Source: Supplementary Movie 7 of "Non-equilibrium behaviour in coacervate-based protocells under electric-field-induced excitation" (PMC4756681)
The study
The authors make membrane-free droplets (coacervates, used as model protocells) by mixing positively charged poly-L-lysine with short single-stranded DNA in a microfluidic channel 80 µm wide and 25 µm deep, apply an electric field along the channel, and film what the droplets do. There are no living cells.

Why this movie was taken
It is part of the tests of how a small dissolved molecule behaves around and inside droplets under a field. Single-panel confocal fluorescence view of one droplet. Green is calcein, a water-soluble fluorescent dye (20 µM in the calcein experiments). The DNA carries a Cy5 (red) label in these experiments, but no red channel is visible in the frames shown. The field strength for this movie, its direction in the frame and the exact moment of switching on are not stated. 47 frames covering 94 s in all, about 2 s apart (played at 10 times real speed). No clock or scale bar is visible; droplets are typically about 20 µm across.

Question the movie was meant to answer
How is calcein distributed in and around the droplet over time when an electric field is applied?

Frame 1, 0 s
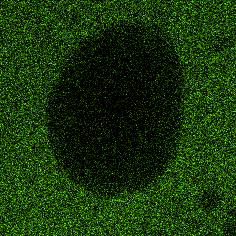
The droplet is a membrane-free protocell, a liquid phase that forms when positively charged poly-L-lysine and negatively charged single-stranded DNA pair up, release their small counter-ions and separate from the surrounding dilute solution. No lipid bilayer guards its edge, so what enters depends on how a solute partitions between the two phases: its charge, its affinity for the polymers and the space in their dense, wet network. Calcein tests this. It is small and carries several negative charges near neutral pH, so it could in principle bind free lysine charges, yet it must compete with DNA for them. An electric field would pull polylysine, DNA, calcein and salt ions in charge-dependent directions and drive flow, and the experiment asks whether that changes the dye's distribution.

At this moment the droplet largely excludes calcein: the surrounding solution fluoresces fairly evenly, while the slightly elongated interior is dark throughout, with only sparse, noise-like signal and no bright rim or internal compartments. Quenching of dye inside could also contribute to the darkness, which one channel cannot rule out. The faint dim patches nearby may be smaller droplets, partly out of focus. Nothing shows yet whether the field is on.

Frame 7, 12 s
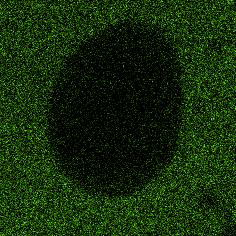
The droplet keeps excluding calcein over these 12 s: its interior stays dark, its edge stays put, and the dye neither builds up at the rim nor collects on one side. A molecule this small would diffuse a droplet's width in water within about a second. Even if the polymer network slows it several-fold, this steadiness probably reflects a partition balance already reached, not slow entry caught early.

The solution outside dims slightly and fairly evenly. With no matching gain inside, bleaching by the scanning laser is likelier than uptake, although a drop in the dye supply is possible.

The droplet also fails to round up. Surface tension should pull a free liquid droplet towards a sphere, so it is probably pinned to a channel wall or held by a steady stress. The small neighbouring dark patch does not drift clearly either. Nothing here demands an active field, but a weak one is not excluded, and the dark interior would hide any internal flow.

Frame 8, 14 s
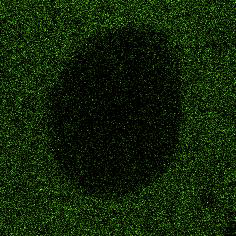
Calcein outside the droplet falls faster in these 2 s than its slow earlier fade. The loss is uneven: the solution along both flanks and beyond one end loses roughly a quarter of its displayed signal, while the solution beyond the other end keeps nearly all of it. Steady bleaching, which I favoured earlier, does not readily explain so abrupt and graded a step. The droplet still excludes the dye from its bulk, although the dark region's edge looks softer along one flank and at the end where the solution stays brighter.

The field may have just come on. A charged dye could drift a droplet's width in seconds under a modest field, so a gradient running from one end of the droplet to the other is what supply from one side and loss towards the other would produce. That is a guess: the frame is scanned line by line, so a sudden focus or illumination change during the scan could also dim one part more than another. Since diffusion would erase a local gradient within seconds, one that lasts would point to continued driving.

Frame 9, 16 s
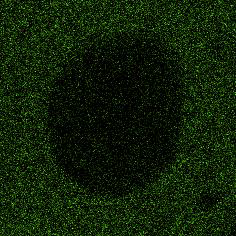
The droplet is losing its exclusion of calcein at one end. The dark region has retreated there by roughly a twelfth of the droplet's width, about 1.5 µm if the droplet is 20 µm across, and the zone just inside the old boundary now matches the solution. The opposite end and the flanks hold their places, so the droplet has not simply moved. Either calcein is entering the outermost coacervate at that end or the polymer phase is contracting away from it; without the polymer label this frame cannot decide.

Calcein also keeps falling in the solution, now including the solution beyond the retreating end, so the outside is dimmer and more even than 2 s ago. Uptake by so thin a zone is too small a sink for that wide loss. If the field is on, calcein is probably leaving the imaged region by electrophoresis or flow faster than it is replaced. Lower excitation or a focus change could dim the field too, but would not by itself push back one end of the dark region while the other stays fixed.

The bulk interior stays dark, and the small neighbouring patch stays put.

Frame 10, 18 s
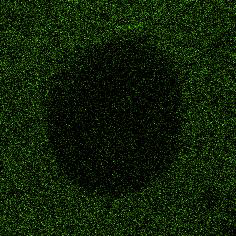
Calcein is starting to concentrate in the outermost layer of one end of the droplet. A small patch brighter than the solution has appeared at that tip, just inside the boundary the droplet had at the start and in the same zone that lost its exclusion 2 s ago. This favours calcein entering over a polymer phase shrinking away, because dye that merely filled vacated space should only match the solution. The patch is seen clearly in one frame, so persistence or growth must confirm it.

The dye outside is now lopsided along the same axis: compared with the start of the fall, the solution beyond the loading end keeps about three-quarters of its displayed signal, and that beyond the opposite end only about six-tenths. A field could do both, delivering anions to one side of a dense polymer phase that slows them and leaving the other side depleted, as in concentration polarisation at ion-selective gels.

The outside fall is slowing, which fits a new transport balance. Beyond the patch the interior still excludes calcein.

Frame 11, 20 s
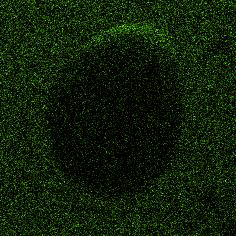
Calcein is now accumulating along one end of the droplet: last frame's small patch has grown into a brighter crescent that lies just inside the original boundary and extends down both shoulders. This growth makes noise or a passing speck unlikely and supports a field being on. A free dye layer only a few micrometres thick should disperse within a fraction of a second in water, so the crescent needs continuous supply, binding, or both.

Calcein's negative charge would drive it towards the anode, so the crescent probably marks the cathode-facing end, where arriving dye enters the dense phase and slows. The same field would pull polylysine towards that end, so exposed lysine charges could also bind calcein there.

The opposite end shows no crescent, and the solution beyond it is now the more depleted, down to nearly half of its 12 s signal against about three-quarters beyond the loading end. That is the polarity expected if the field carries dye past the droplet from the loading side and less arrives to replace it downstream. Most of the interior stays dark, and the droplet holds its position.

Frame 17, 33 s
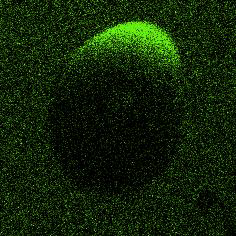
Calcein keeps entering the droplet through one end and concentrating there. The crescent brightens steadily and thickens inward into a cap, while its outer edge stays sharp and fixed at the droplet's original boundary, so the dye lies within the coacervate.

The cap becomes far brighter than the solution, so this is not just equalisation with the outside. Probably the field drives anionic calcein in from the cathode-facing side, and transient binding to lysine charges slows and holds it. If the droplet is about 20 µm wide, the diffuse front advances only a few micrometres in 13 s, much slower than free dye would move. Field-driven local enrichment of polylysine, unlabelled here, could strengthen the capture.

The solution dims only a little more, and it stays brighter beyond the loading end than beyond the far end, so uptake by the cap has not visibly emptied its surroundings. The far end stays dark, so loading is directional.

A small, faint central spot recurs in the same place through these frames, strongest at about 29 s and about twice as bright as the coacervate around it. That persistence is more than noise. A tiny dye-containing vacuole is the likeliest reading, though dye out of focus is possible.

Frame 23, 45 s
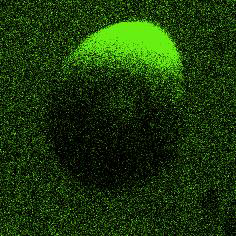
The droplet keeps capturing calcein at its loaded end faster than the dye spreads onward. The cap brightens and its front creeps inward by roughly two to three micrometres in 12 s if the droplet is about 20 µm wide, while the far end stays dark. This fits field-driven entry with repeated binding to lysine charges. The tip now saturates the detector, so its true concentration is hidden and some of the apparent advance is simply brightening.

The solution outside dims until about 37 s and then regains nearly half of its displayed signal by 45 s, on all sides of the droplet. Uptake is therefore not emptying the surroundings; fresh dye is probably arriving by electrophoresis or flow.

Calcein reaches further down one flank than the other, so the field or a surface flow may run oblique to the droplet. Strong internal circulation should fold the dye into swirls, and none appear.

The central spot now grows: from about 39 s it brightens steadily and widens in place, ahead of the cap. A small vacuole taking up calcein fits best, although it still has no clear boundary and out-of-focus dye could contribute.

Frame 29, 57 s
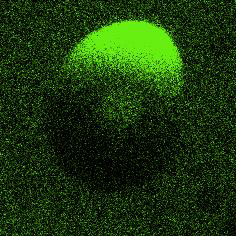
The droplet is now clearly gathering calcein in a second place: the small central spot has grown into a rounded glow ahead of the cap that spans roughly a quarter of the droplet's width and is about as bright as the solution. It has widened in place since about 39 s. A dimmer zone still separates it from the cap, so simple spreading of the cap's front would not readily produce it.

A vacuole, a pocket of dilute phase opening inside the coacervate, is the best candidate. In this study's companion movies of labelled droplets, rounded polymer-poor vacuoles open near the droplet centres within roughly 10–15 s at 40 V/cm, while none appears at 10 V/cm. Here the glow lacks a sharp boundary, so dye captured at the droplet's upper or lower surface and seen out of focus remains possible. Internal circulation is less likely, because the glow grows without moving.

Meanwhile the cap thickens only slightly, still further along the same flank, consistent with strong retention. The far half stays dark. The solution outside has lost part of its recovery since 45 s, so I would not infer a steadily rising dye supply.

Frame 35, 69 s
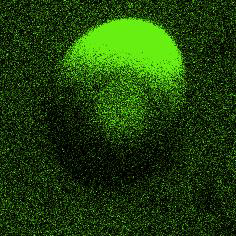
The droplet keeps filling its central calcein-rich region, which grows and brightens over these 12 s while staying in place. It now spans about a third of the droplet's width, with a rounded edge where it meets the dark coacervate on either side. This strengthens the vacuole reading: an electric field can probably unbalance polymer and salt inside until a pocket of dilute phase opens and enlarges. The region now outshines the solution outside, so trapped outside solution alone would not explain it. Calcein probably seeps in from the loaded cap, and the dim zone separating them is partly filling. Dye captured on the upper or lower surface and seen out of focus remains possible.

The cap's inner front advances little, as strong retention predicts, while its outer edge bulges slightly and looks more rounded. The droplet's opposite end and its flank beyond the cap keep their places, so it has not shifted; the loaded end is probably swelling or relaxing, although glare from the saturated cap could add to the apparent bulge. The far end remains the darkest part, so uptake is still directional.

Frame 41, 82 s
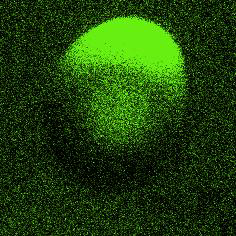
The droplet keeps enlarging its central calcein pool, which brightens and widens from about a third to roughly two-fifths of the droplet's width. The pool remains in place, so a stationary vacuole still fits better than loaded material being swept through, although its edge stays too diffuse to exclude out-of-focus dye.

By 78–82 s calcein is nearly even along the pool, from the side facing the cap to the side facing the dark coacervate, and then falls off. The tail of a front diffusing from the cap should decline steadily with distance instead. A fluid pocket in which dye mixes freely, bounded by denser coacervate that slows its exit, would give this plateau.

Coacervate between cap and pool has brightened until it is almost as bright as the pool, and the flanks near the cap are also less dark, so exclusion is eroding there, while the far end remains darkest. The saturated cap advances little inward. Its outer edge keeps its rounded shape and sits only slightly further out, so no abrupt deformation accompanies the loading.

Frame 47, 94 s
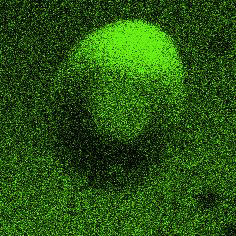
The droplet's loaded end stops gaining calcein and begins to lose it, reversing the capture seen until 82 s. At 84–86 s the cap's middle first spreads inward and the dim zone between cap and pool fills; the cap then fades, beginning at its less heavily loaded shoulder. By 94 s only a core along the more heavily loaded flank remains very bright, and dye further along that flank's edge matches the solution.

The solution outside refills over the same period, first and most strongly beyond the far end, where it climbs to about twice its 82 s signal and overshoots its level at 0 s. Dye is therefore arriving from outside the imaged region. The solution nearest the loaded tip recovers little, so released dye is not the main source.

Probably the field was switched off or weakened at about 82–84 s. Without that drive, calcein would unbind from lysine charges and diffuse away, slowed by rebinding, while dye displaced along the channel flows or diffuses back. A field reversal should load the far end, and no bright cap forms there in 10 s.

The pool dims slightly, but its edge against the dark coacervate sharpens, favouring a vacuole. The far end stays darker than the solution, so the droplet remains a distinct phase.

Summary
The droplet is a membrane-free polylysine–DNA phase whose charge balance and dense network govern dye entry. From 0 to 12 s it excludes calcein steadily, as expected if partition is already settled. At 14 s calcein in the surrounding solution dims abruptly, least beyond one end of the droplet; by 16 s that same end loses its exclusion, and from 18–20 s dye concentrates just inside its boundary while the solution beyond the opposite end becomes the more depleted. Probably the field has come on, driving this anion in from the cathode-facing side while lysine charges bind and slow it. By 33 s the dye forms a cap; by 45 s its tip saturates the detector, and its front creeps inward slowly. A faint central spot, persistent from about 22 s, grows from about 39 s into a pool two-fifths of the droplet's width by 82 s; it is probably a vacuole of dilute phase. From 84 s the cap spreads inward and then fades while the outside refills, suggesting that the field stopped or weakened. At 94 s the dye remains asymmetric and the far end stays darker than the solution, so the droplet persists as a distinct phase.

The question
Calcein goes from nearly uniform exclusion (0–12 s) to strongly one-sided loading. It enters one end (16–20 s), concentrates there (20–33 s), saturates (45–82 s) and collects in a central pool (seen faintly from 22 s, growing from 39 s), while the far end remains darkest. Outside, it dims from 14 s, most beyond the far end, recovers partly between 37 and 45 s, falls back, and refills after 82 s, overshooting its starting signal beyond the far end. The movie answers clearly where the dye goes. The lopsided outside and the reversal at 84 s support a field as the cause, but switching times and direction are unstated, and no calcein control without a field is shown. Saturation and possible quenching prevent reading true concentrations in the cap.

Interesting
1. The cap loses calcein slowly and still holds much of it at 94 s. Binding to lysine charges could give the droplet a short memory of the field. I am fairly sure of the retention, but not of its cause. Unsaturated imaging, photobleaching recovery and varied salt would test it.

2. The central pool begins as a small spot well ahead of the cap, widens in place, fills almost evenly along its length and keeps a sharp far edge as the outside refills. In the study's companion movies, polymer-poor vacuoles open near droplet centres at 30–40 V/cm and none appears at 10 V/cm. A vacuole could thus act as a field-made compartment that collects solutes. I am fairly confident; out-of-focus dye remains possible. Optical sections with labelled DNA and polylysine alongside calcein should show whether both polymers are depleted there.

3. After 82 s the solution beyond the far end becomes brighter than it was before loading began. Dye that the field had piled up elsewhere in the channel may be flowing back. I am confident of the overshoot but unsure of its source, and a change in illumination could contribute. A wider view, with the field's switching recorded and tracer beads to show flow, would test it.

